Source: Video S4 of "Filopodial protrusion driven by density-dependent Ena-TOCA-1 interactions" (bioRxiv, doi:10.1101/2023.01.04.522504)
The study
The authors examine two proteins linked to actin assembly, the membrane adaptor TOCA-1 and the actin filament elongator Ena, in axonal growth cones. Eye explants from Xenopus embryos are cultured on laminin-coated glass, where retinal ganglion cell axons grow out and form many filopodia (thin, actin-rich protrusions).

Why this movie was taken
It is part of the two-colour live imaging of both proteins during filopodial movement. RNAs for mNeonGreen-TOCA-1 (green) and mScarlet-Ena (magenta) were co-injected into embryos at the 4-cell stage; where both signals are strong, the overlay looks white. There is no separate membrane marker. Single panel, one growth cone, both channels imaged simultaneously by TIRF microscopy with highly inclined (HILO) illumination, 1.5 s per frame, printed clock 0 to 180 s. Scale bar 10 µm. White letters (I, M or L) are marks added by the authors at events they scored, not fluorescence.

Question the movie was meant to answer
Where are TOCA-1 and Ena relative to each other in the growth cone over time, and how does this relate to the behaviour of filopodia and their tips?

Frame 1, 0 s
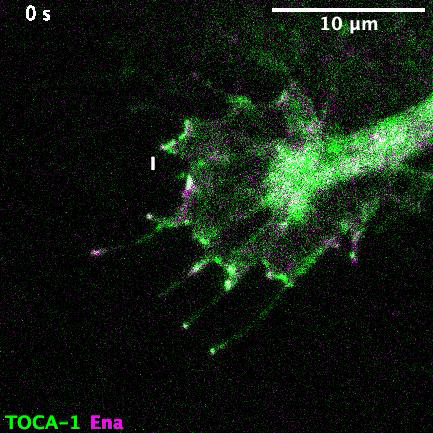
A retinal ganglion cell axon ends here in a spread growth cone, the motile structure that steers it across laminin. Behind its thin, actin-rich margin lies a thicker central domain continuous with the axon shaft. From other work, TOCA-1 binds curved or phosphoinositide-rich membrane through its F-BAR domain and recruits actin regulators, including N-WASP and Ena, through its SH3 domain. Ena stays near growing barbed ends, speeds elongation and hinders capping. The movie asks whether the two proteins meet where filopodia start and at the tips that later advance or stall.

The growth cone is already well spread, with several filopodia, the longest reaching about 6-7 µm beyond the margin. TOCA-1 lines short, discontinuous stretches of the leading edge, often at filopodial bases, and faintly marks shafts. Ena is more restricted: it dominates one forward filopodium's tip and part of the nearby edge, while other tips and edge patches carry both proteins, so overlap is local and its balance varies. Both are strong in the central domain and axon, where greater thickness probably adds signal without implying association. The authors' "I" sits just outside the front margin, probably marking an initiation; one frame cannot show which filopodia are growing.

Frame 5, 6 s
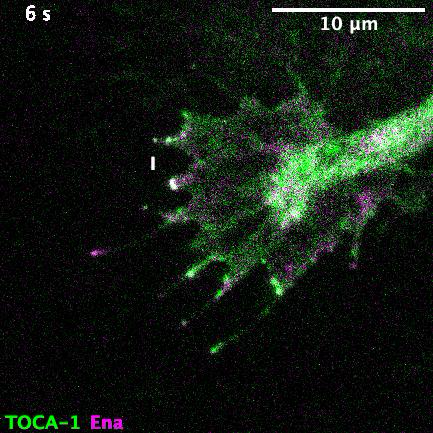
The growth cone is starting a new filopodium at its front margin. A patch already rich in both proteins, at first stretched along the edge with Ena extending to one side, compacts within about 3 s while moving steadily outward, roughly 0.3 µm per frame. By 6 s it caps a short protrusion about 1 µm ahead of its starting point, with weaker, Ena-tinged signal behind. The proteins are therefore clustered when the movement begins and stay together at the new tip. Probably TOCA-1 concentrates actin regulators at the membrane while Ena keeps clustered barbed ends growing; co-clustering alone does not show that TOCA-1 recruits Ena.

On one side a TOCA-1-rich protrusion lengthens slightly into a thin tip. The "I" lies between it and the new filopodium, so which one it marks remains uncertain. On the other side, a short filopodium with a small mixed tip gains about 0.6 µm.

The long filopodia barely change length: one keeps its Ena-rich tip and another its TOCA-1-rich tip. Visible accumulation of either protein is thus not enough for net extension, since assembly may be balanced by retrograde flow.

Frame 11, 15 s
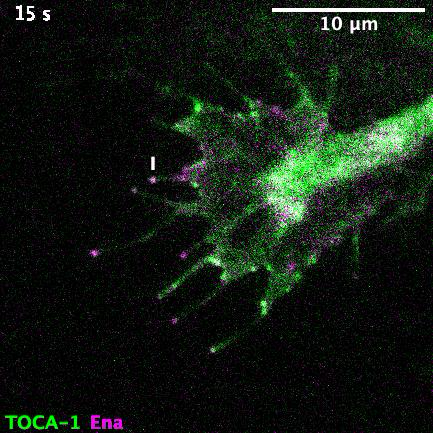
The new filopodium is now elongating while its tip complex changes composition. Its tip advances fairly steadily, about 1.3 µm in 9 s. Both proteins stay strong in the cap until about 9 s; TOCA-1 then drops by nearly half within 3 s, while Ena declines later and less, leaving a smaller, Ena-dominated tip. Simple defocus should dim both together, so TOCA-1 is probably leaving or being diluted, while Ena stays with the growing barbed ends. TOCA-1 may therefore matter more for starting this protrusion than for sustaining it. The "I" now sits beside this tip, so it most likely marks this filopodium.

On its other side, the short filopodium that was already lengthening grows just as fast, about 1.3 µm, and keeps a small tip with both proteins throughout. Loss of TOCA-1 is therefore not a requirement of elongation, and its tip now lies farther out than the new one.

A second, weaker spot containing both proteins appears farther along the front at about 9-12 s, then also becomes Ena-dominated, but it moves only about 0.4 µm before nearly stopping. The longest Ena-tipped filopodium stays still as well, so retained Ena does not by itself predict advance.

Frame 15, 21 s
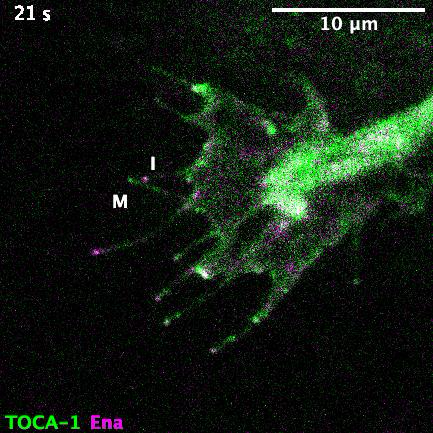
The new filopodium and its long-shafted neighbour are converging, which the new "M" beside them probably marks as a merger. The Ena-rich tip advances only about 0.5 µm in 6 s, slower than before. The neighbour swings sideways, cutting tip separation from about 1.4 to 1.0 µm, and its tip shifts from mixed signal to TOCA-1 dominance. By 21 s the Ena tip lies against the neighbour's TOCA-1-marked shaft, probably through contact and zippering of their membranes or actin bundles, but two filopodia simply crossing would look the same.

Nearby, a slower filopodium and another forward one each gain roughly half a micrometre as Ena fades at their tips relative to TOCA-1, so a switch to Ena is not a general rule for elongation.

The growth cone also remodels its margin unevenly: a patch with both proteins moves outward with one front edge, while a side edge withdraws about 1-1.5 µm and stays TOCA-1-rich. TOCA-1 patches therefore accompany both protruding and retreating membrane.

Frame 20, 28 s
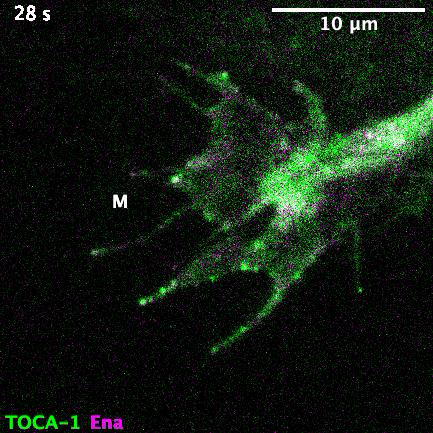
The growth cone is consolidating filopodia while pushing membrane out between them. The pair beside the "M" now ends in one faint, Ena-tinged tip and stays single, which favours merger over crossing. Farther along the front, two longer filopodia also swing together by about 27 s, while the margin between them advances roughly 2 µm. A patch rich in both proteins leads this advance, then breaks into TOCA-1-rich spots along the combined protrusion. Branched actin probably fills the gap as the bundles converge.

At the merged filopodium's base, a new cluster of both proteins brightens around 24 s, compacts, and moves about 1 µm by 28 s. It resembles the earlier initiation cluster but has not yet produced a clear filopodium.

The longest filopodium loses much of its tip Ena without shortening, so strong Ena is not needed to hold length over these seconds. The side edge keeps withdrawing, carrying its TOCA-1 patch along.

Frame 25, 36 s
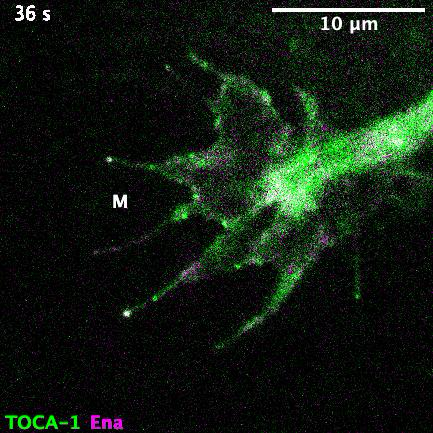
The growth cone is now extending the two consolidated filopodia, and both advancing tips carry TOCA-1 together with Ena. The cluster at the merged filopodium's base did not start a new protrusion: it jumped about 1.7 µm outward along the existing shaft by 30 s, then stalled as a TOCA-1-rich spot. The faint tip ahead gained both proteins and advanced about 1.8 µm in 8 s, so the cluster may have supplied components, though its transfer to the tip is not visible. The combined protrusion also lengthens, by about 1.3 µm, as its shaft spots thin out and a compact tip complex strengthens, which probably reflects renewed barbed-end assembly. Here TOCA-1 is not limited to initiation, as the first new filopodium had suggested.

The longest filopodium holds its length with a weak, Ena-tinged tip, while a TOCA-1-rich patch spreads outward at its base. Elsewhere, TOCA-1 lines withdrawing margin, and one edge patch shifts about 3 µm rearward, so its presence still does not specify protrusion.

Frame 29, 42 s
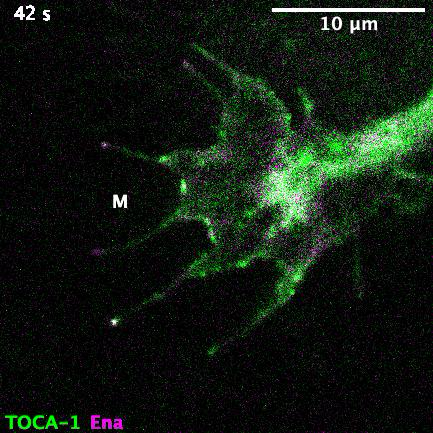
The two filopodia that were extending together now diverge. One keeps TOCA-1 and Ena in a compact tip complex and advances steadily, about 1 µm in 6 s. The other's tip complex shifts to Ena dominance from about 40 s, while the filopodium mostly swings sideways and gains only a few tenths of a micrometre. The longest filopodium keeps an Ena-tinged tip without extending, and an Ena-tinged tip elsewhere retreats about 1 µm. Ena remaining without much TOCA-1 thus accompanies stalling or withdrawal here, though the earlier new filopodium advanced in that state.

Between the filopodia, the growth cone pushes out margin by nearly 1 µm on either side of the longest one's base. Spots carrying both proteins ride these edges: one stretches along the membrane, and two others appear to coalesce, probably marking local actin assembly. Neither has produced a filopodium.

On the far side, a TOCA-1-rich edge patch moves about 2 µm rearward with withdrawing margin, faster than typical growth cone retrograde flow, so edge collapse probably contributes.

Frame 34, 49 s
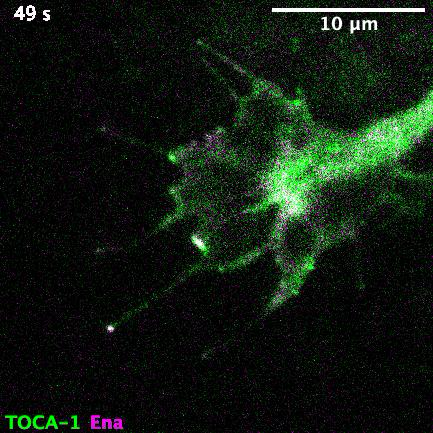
The growth cone is concentrating TOCA-1 and Ena together at one site on its front margin, between the longest filopodium and the compact-tipped one. The patch that earlier stretched along this edge brightens sharply in both proteins from about 45-46 s, then contracts into a short bar as the membrane beneath it advances about 1 µm. It resembles the first initiation cluster, but no filopodium has emerged; it probably marks intense local actin assembly. Across the longest filopodium's base, the other patch disperses along the margin, so early co-clustering does not always mature.

The compact-tipped filopodium keeps both proteins but gains only about 0.5 µm, slower than before, so their joint presence does not set a fixed growth rate. The neighbour that had been swinging moves sideways another 1 µm as its tip signal fades. The longest filopodium holds its length with little tip signal.

On the far side, one filopodium shortens by roughly 1 µm after losing its Ena-tinged tip, as adjoining margin withdraws. TOCA-1 briefly gathers along that remodelling edge.

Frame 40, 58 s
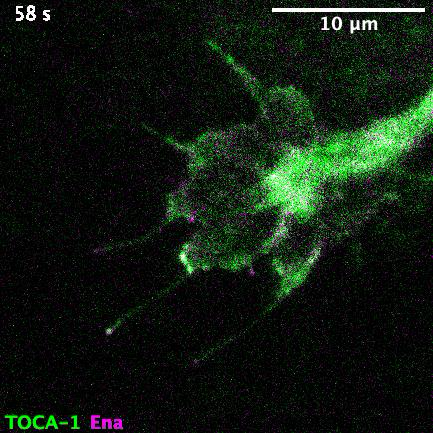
The growth cone is converting the TOCA-1/Ena cluster into a broad protrusion rather than a new filopodium. The short bar keeps both proteins and rides the advancing membrane about 1.5 µm in 9 s, slowing in the second half. It reaches the base of the compact-tipped filopodium, whose lower shaft is overtaken by the margin. Sustained co-clustering here probably marks branched actin assembly along a curved edge, so it is not a signature of filopodium initiation alone.

That filopodium's tip complex dims while the tip almost stops, so its free length shrinks mainly because the margin advances over its base. On its other side, a long filopodium does the reverse: its small, Ena-dominated tip creeps out about 0.7 µm while the web at its base withdraws, exposing more shaft. Ena without much TOCA-1 can thus accompany slow advance.

On the opposite flank, two neighbouring filopodia swing together and appear as one TOCA-1-rich shaft by 58 s, probably zippering as adjoining margin withdraws. Nearby, the filopodium that formed by the earlier merger loses its Ena-tinged distal end as TOCA-1 spreads along its remaining shaft; it has retracted or its tip has become too faint to see. Small Ena-dominated spots appear at the front margin, but no protrusion has yet formed from them.

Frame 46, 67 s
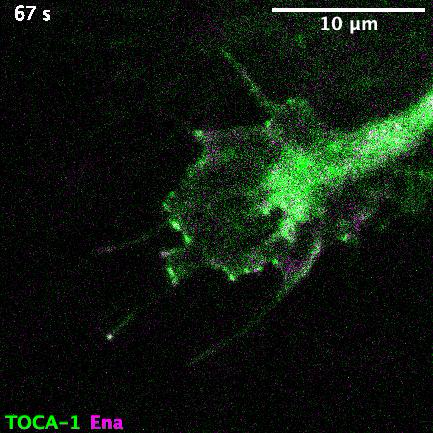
The growth cone is splitting its TOCA-1/Ena patch along the advancing margin. The bar at the compact-tipped filopodium's base brightens in both proteins at about 60 s, then by 63 s resolves into an Ena-tinged end and a TOCA-1-rich end. Both keep moving outward, by roughly 1.3 µm overall, without forming a long filopodium. Probably each end marks a separate site of actin assembly beneath curved membrane.

The small Ena-dominated margin spots give way to TOCA-1-rich or mixed ones: one drifts about 1 µm sideways along the edge, and a TOCA-1 line forms beside the longest filopodium's base, then breaks into spots. If these are the same sites, Ena can precede strong TOCA-1, so the recruitment order is not fixed.

The three forward filopodia hardly change length; only the compact one retains a strong mixed tip. On the opposite flank, the filopodium that extended after the earlier merger shrinks back to a bright spot at the margin, through retraction or fading, so the protrusion that gained both proteins at its tip lasted only about half a minute after losing them. The zippered shaft beside it persists, shortening by about 1 µm as TOCA-1-lined membrane withdraws at its base.

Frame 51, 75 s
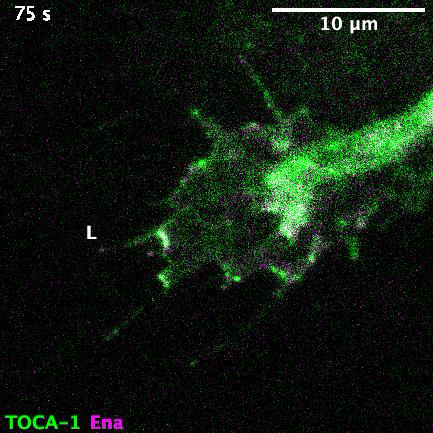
The growth cone is filling a notch in its front margin beside the longest filopodium with new membrane, and the new "L" just ahead probably marks this as lamellipodial advance toward that filopodium's tip. Separate TOCA-1-rich spots give way to one spot strong in both proteins at about 70 s. By 72 s this has become a crescent lining the concave edge, and it then straightens while riding the margin outward, about 1.6 µm in 8 s at a fairly steady rate. Ena strengthens where TOCA-1 already sat, probably sustaining actin assembly across a broad front. The longest filopodium's tip stays put, so the margin overtakes its shaft.

The compact-tipped filopodium loses its strong tip complex from about 72 s without clear shortening, so that complex is not needed to hold length here. Ena signal in the axon is by now about 40% below its starting level, against 10% for TOCA-1, probably through bleaching, so balances are best compared between nearby times.

On the opposite flank, the spot left by the previously merged filopodium moves out about 1.4 µm, mostly by 72 s, as a TOCA-1-rich tip. This is probably regrowth, though nearby margin also withdraws.

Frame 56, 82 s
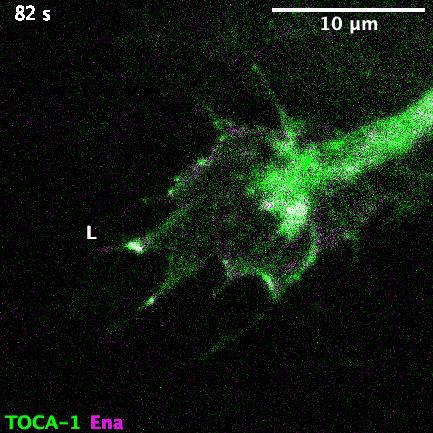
The growth cone is narrowing its lamellipodial front onto existing filopodia. Beside the "L", the crescent contracts by 79-81 s into a compact spot strong in both TOCA-1 and Ena. This spot moves about 1.9 µm outward along the shaft, fastest at the end, with a tapering web of margin behind it. The faint, Ena-tinged filopodium tip ahead barely moves, so membrane advances over the shaft rather than the filopodium elongating. Probably branched actin assembly becomes focused where membrane curves around the bundle.

A second forward filopodium does much the same: its base patch moves about 1.7 µm along the shaft, mostly after 78 s. Ena briefly leads TOCA-1 there before the two overlap, so Ena may mark the growing edge while TOCA-1 lines membrane just behind.

Between these and the flank, a new short filopodium leaves the margin. A TOCA-1-rich spot with little Ena buds from the edge at about 76 s and sits roughly 1 µm out by 81 s, Ena joining it from about 80 s. This start is TOCA-1-led, unlike the fully mixed cluster of the first initiation.

A third cluster gathers at the concave margin near another filopodium's base without comparable advance. On the opposite flank, one filopodium swings and shortens by nearly 1 µm as its Ena-tinged tip becomes TOCA-1-dominated.

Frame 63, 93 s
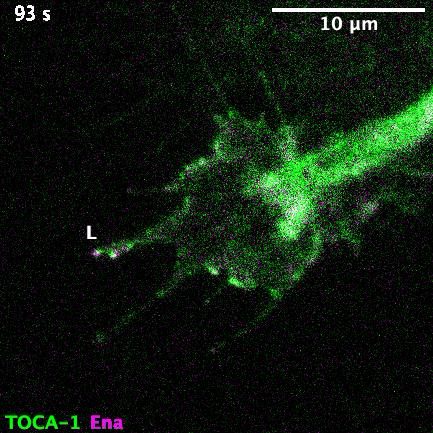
The growth cone delivers the TOCA-1/Ena cluster beside the "L" to the tip of an existing filopodium, which then starts to move. The compact spot keeps advancing, about 1.3 µm by 87 s, and meets the previously faint, stationary tip at about 88-90 s. It stretches and divides into an Ena-rich tip and mixed spots just behind. The tip has stood still since the margin began advancing, but gains about 0.3 µm by 93 s, so extension begins within a few seconds of contact. The cluster probably rode a narrowing membrane web or moved along the actin bundle; these frames do not separate the two.

The second forward filopodium's spot also moves outward but fades, leaving a weak, mixed tip.

Farther along the front, a thin filopodium comes into view, its tip first distinct at 87 s with both proteins and then advancing about 0.8 µm by 93 s as it dims. It may have dropped toward the glass rather than just formed.

The third cluster, which had seemed stalled, now takes part in margin advance: the neighbouring notch fills by about 1 µm while TOCA-1-rich and mixed patches spread sideways along its edge, probably shifting actin assembly across the concave front. On the opposite flank, one long filopodium shortens by roughly 0.7 µm while nearby margin advances slightly, without a strong Ena cluster.

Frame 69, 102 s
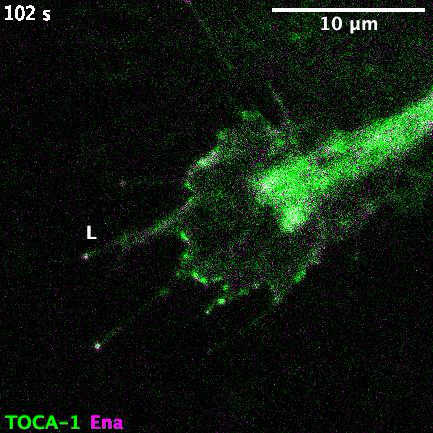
The growth cone now extends several forward filopodia, two of them ending in compact tips with TOCA-1 and Ena. Beside the "L", the mixed spots behind the tip disperse by about 96 s, leaving diffuse signal in the narrow web and a small side spur. The tip, which began moving when the cluster reached it, advances steadily, about 0.8 µm across the interval, keeping both proteins. The "L" therefore most likely marks re-extension of a filopodium once lamellipodium has caught up with it; the timing fits supply of tip components, though it does not prove it. In the next forward filopodium, both proteins sharpen at the tip by 94 s without a visible cluster travelling along its shaft. That tip gains about 0.4 µm, so components may have gathered locally, although a tip moving nearer the glass could also brighten.

The thin filopodium farther along the front gains about 0.6 µm with a small tip holding both proteins.

At the margin that had been filling a notch, the patches break into spots. One TOCA-1-rich spot moves out about 1.5 µm along the faint short filopodium that had budded there, with little Ena, probably riding its narrowing base. TOCA-1 spots also line a concave edge between the forward filopodia, which advances no further.

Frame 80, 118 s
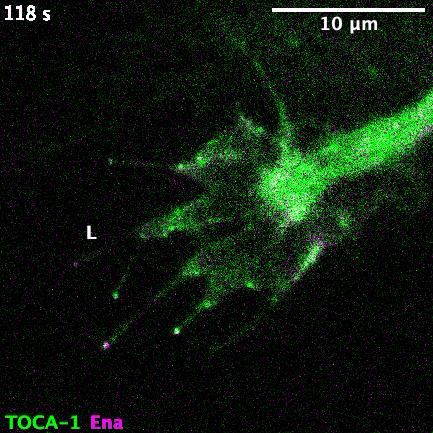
The growth cone is turning a broad front into separate finger-like lobes, while a short filopodium at its edge takes over as the most active. TOCA-1 gathers brightly at that filopodium's base at 105-108 s, then a compact tip strong in both proteins appears by about 112 s. The tip advances roughly 2.4 µm in all, half of it in the last 6 s, so TOCA-1-rich assembly at the base may again precede fast growth.

Beside the "L", the tip gains about 0.8 µm by 111 s, completing some 1.8 µm of re-extension, then stalls as TOCA-1 drops away at about 112-114 s and Ena lingers. A side filopodium near the earlier spur flickers into view from about 104 s and is clear by 110 s, already about 3 µm long, so it probably dropped toward the glass rather than growing that fast. It then lengthens by about 0.8 µm, gaining TOCA-1 and, briefly at 117 s, Ena at its tip. The compact-tipped filopodium turns Ena-dominated and only swings.

Notches deepen between the lobes as margin withdraws, probably where assembly lags retrograde flow. On one flank, two filopodia apparently zipper into one TOCA-1-marked shaft; on the other, both proteins intensify along a straight edge that does not advance.

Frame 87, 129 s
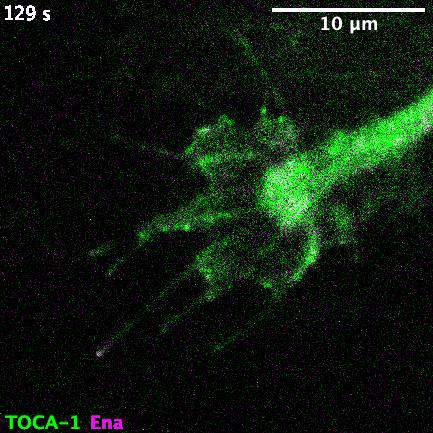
The growth cone is ending its front's most active extension and pushing new membrane along one flank. The short filopodium advances about 1 µm more by 123 s, its compact tip turning TOCA-1-rich. It then stalls, pulls back about half a micrometre and loses that complex. Probably its barbed ends become capped or the assembly complex disassembles, letting retrograde flow catch up. Its Ena-tipped neighbour keeps a tip with both proteins, in shifting proportions, and lengthens slowly, about 0.7 µm. Beside the "L" site, both filopodia shorten by over 1 µm; the side one loses its bright TOCA-1 tip before most of its withdrawal.

On the flank, margin balloons outward by 1-1.5 µm into scalloped lobes lined by TOCA-1-rich and mixed spots, probably broad branched-actin assembly. A TOCA-1-rich spot moves about 1.6 µm along the adjacent filopodium, then disperses as the shaft swings without extending, so TOCA-1 leaving a base does not guarantee growth. On the opposite flank, the bright straight edge bends and becomes more TOCA-1-dominated, still without advancing.

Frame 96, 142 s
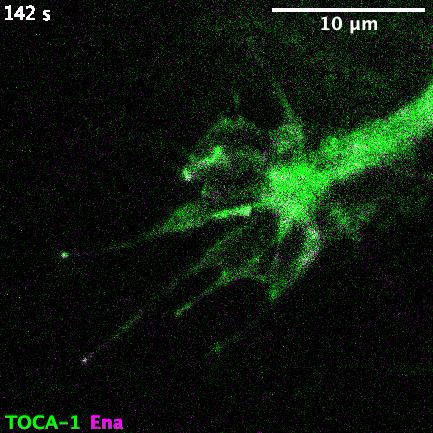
The growth cone now puts its steadiest extension into one forward filopodium. The pair at the "L" site appears as a single shaft by 132 s, probably through zippering, as its tip gains strong TOCA-1 and then Ena. That compact tip then advances about 2.3 µm in 10 s, the behaviour expected if clustered barbed ends keep elongating, and much like the extension that followed the first merger. Its long neighbour gains about 1 µm with an Ena-dominated tip, so marked TOCA-1 is not required for slower growth. The previously stalled short filopodium shortens by another 1 µm or so without a strong tip complex.

At that lobe's inner end, a mixed spot on the first filopodium's shaft lengthens into a bar whose rear end moves about 1.3 µm toward the central domain, possibly carried by retrograde flow.

The ballooned flank loses its scattered edge spots, while a patch along its lower side brightens from about 135 s and stretches into a bar. Its mixed end moves outward about 1.3 µm after 138 s, without a new filopodium yet. On the opposite flank, the static edge regains Ena, so recruitment alone still does not drive advance.

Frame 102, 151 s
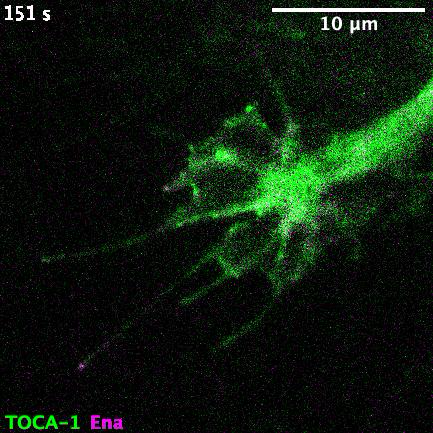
The growth cone turns the mixed end of the flank bar into a narrow, pointed protrusion. The bar separates: its inner part stays put as a TOCA-1-rich patch, while its outer end advances about 1.6 µm, its tip becoming Ena-tinged. A second, TOCA-1-rich spot marks the margin beside it from about 147 s. Co-clustering thus precedes local protrusion again, with Ena probably retained near growing barbed ends, though a mature filopodium is not yet clear. TOCA-1 also gathers at the flank's upper corner as it sharpens outward by nearly 1 µm.

The steadily extending filopodium slows, gaining about 1.3 µm. Its mixed tip complex persists to 148 s, then fades while slight advance continues. Its Ena-dominated neighbour gains about 0.5 µm.

At the first filopodium's base, the mixed bar slides roughly 1 µm further rearward and joins the central domain by about 150 s, strengthening the case for retrograde transport, while the surrounding web narrows. On the opposite flank, the static edge loses much of its signal in both proteins without advancing.

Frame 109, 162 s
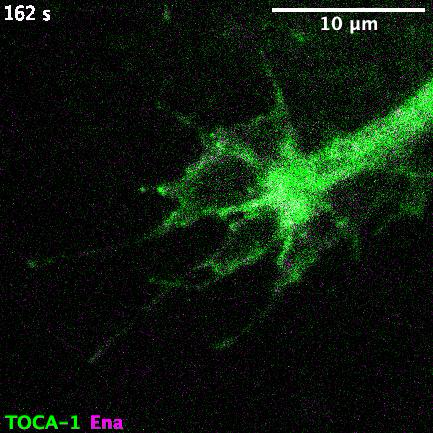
The growth cone turns the flank's pointed protrusion into a short filopodium while filling the notch beside it. The TOCA-1 spot on that notch brightens by 154 s into a crescent with substantial Ena. It rides the membrane outward about 2 µm, then compacts near the new filopodium's base by 160 s and becomes TOCA-1-rich. The filopodium's tip advances about 1.6 µm while changing from Ena-tinged to TOCA-1-rich. Ena has faded cell-wide by now, probably through bleaching, so this tip may hold more Ena than it shows, and its growth cannot be called independent of Ena. Broad assembly probably gathers onto this bundle, as it did beside the "L".

At the flank's upper corner, the TOCA-1 spot disappears and the margin withdraws into a straighter edge, so its brief sharpening was not sustained.

The steady forward filopodium gains another 0.9 µm despite a weak tip. Ena leaves its neighbour's tip and spreads back along the distal shaft as that filopodium shortens by about 0.7 µm, mostly after 156 s, consistent with Ena supporting elongation there. The short filopodium swings toward this neighbour's shaft and appears to cross it, as the lobe at its base narrows.

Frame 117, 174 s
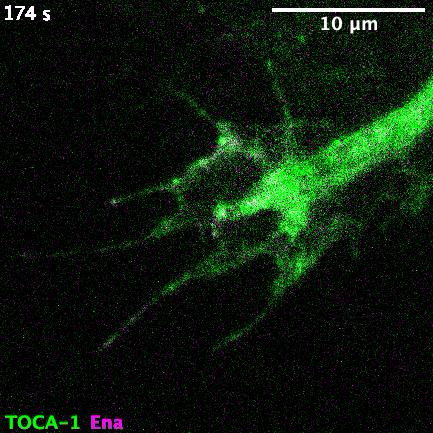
The growth cone is thickening its interior along the shaft that leaves the central domain, while its short lobe is absorbed into a neighbouring filopodium. The thin bar on this shaft becomes a broad arm rich in both proteins, mostly by 169 s, and ends in a bright knob. Probably cytoplasm is filling the shaft, as in engorgement, though rearward-flowing material or collapse of the surrounding web could also contribute. A mixed spot briefly brightens on a side spur near 172 s.

The short filopodium disappears as a separate process by 168 s, while a TOCA-1-rich spot moves about 3 µm outward along the lobe to the neighbour's shaft, probably as membrane zippers around both bundles. That neighbour shortens by about 1 µm even though its tip is again Ena-tinged, which weakens my earlier link between Ena loss and its shortening.

The flank filopodium extends about 1.8 µm, mostly after 166 s, as a compact tip with both proteins forms. The margin at its base withdraws, lengthening its exposed shaft, while a mixed cluster strengthens at the upper corner without advancing.

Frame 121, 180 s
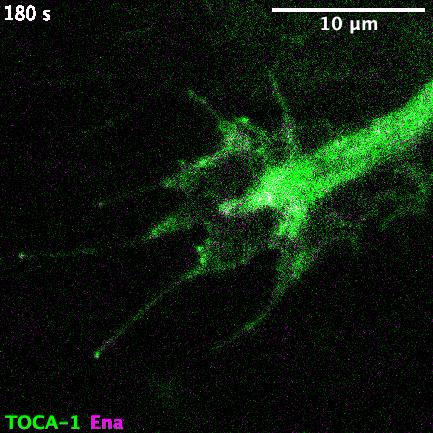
The growth cone is filling a gap between its central arm and the steadier forward filopodia. The spur spot I called brief is probably part of this: a compact, TOCA-1-rich spot with some Ena appears farther out at 175 s, becomes a crescent along the curved margin by 178 s, and breaks into spots beside a filopodium base by 180 s, about 1 µm farther out. This again resembles broad actin assembly gathering onto an existing bundle. The arm shortens slightly as its knob dims, so cytoplasmic filling is not advancing it.

The flank filopodium gains about 0.9 µm while its tip complex dims. The forward filopodium above that gap's base gains only about 0.4 µm as its tip becomes TOCA-1-rich. The longest one's tip brightens with Ena, then shows both proteins, without advancing.

At the upper corner, the mixed cluster disperses. Across the movie, joint clusters often accompany local protrusion, but neither protein alone nor their overlap predicts whether a tip grows.

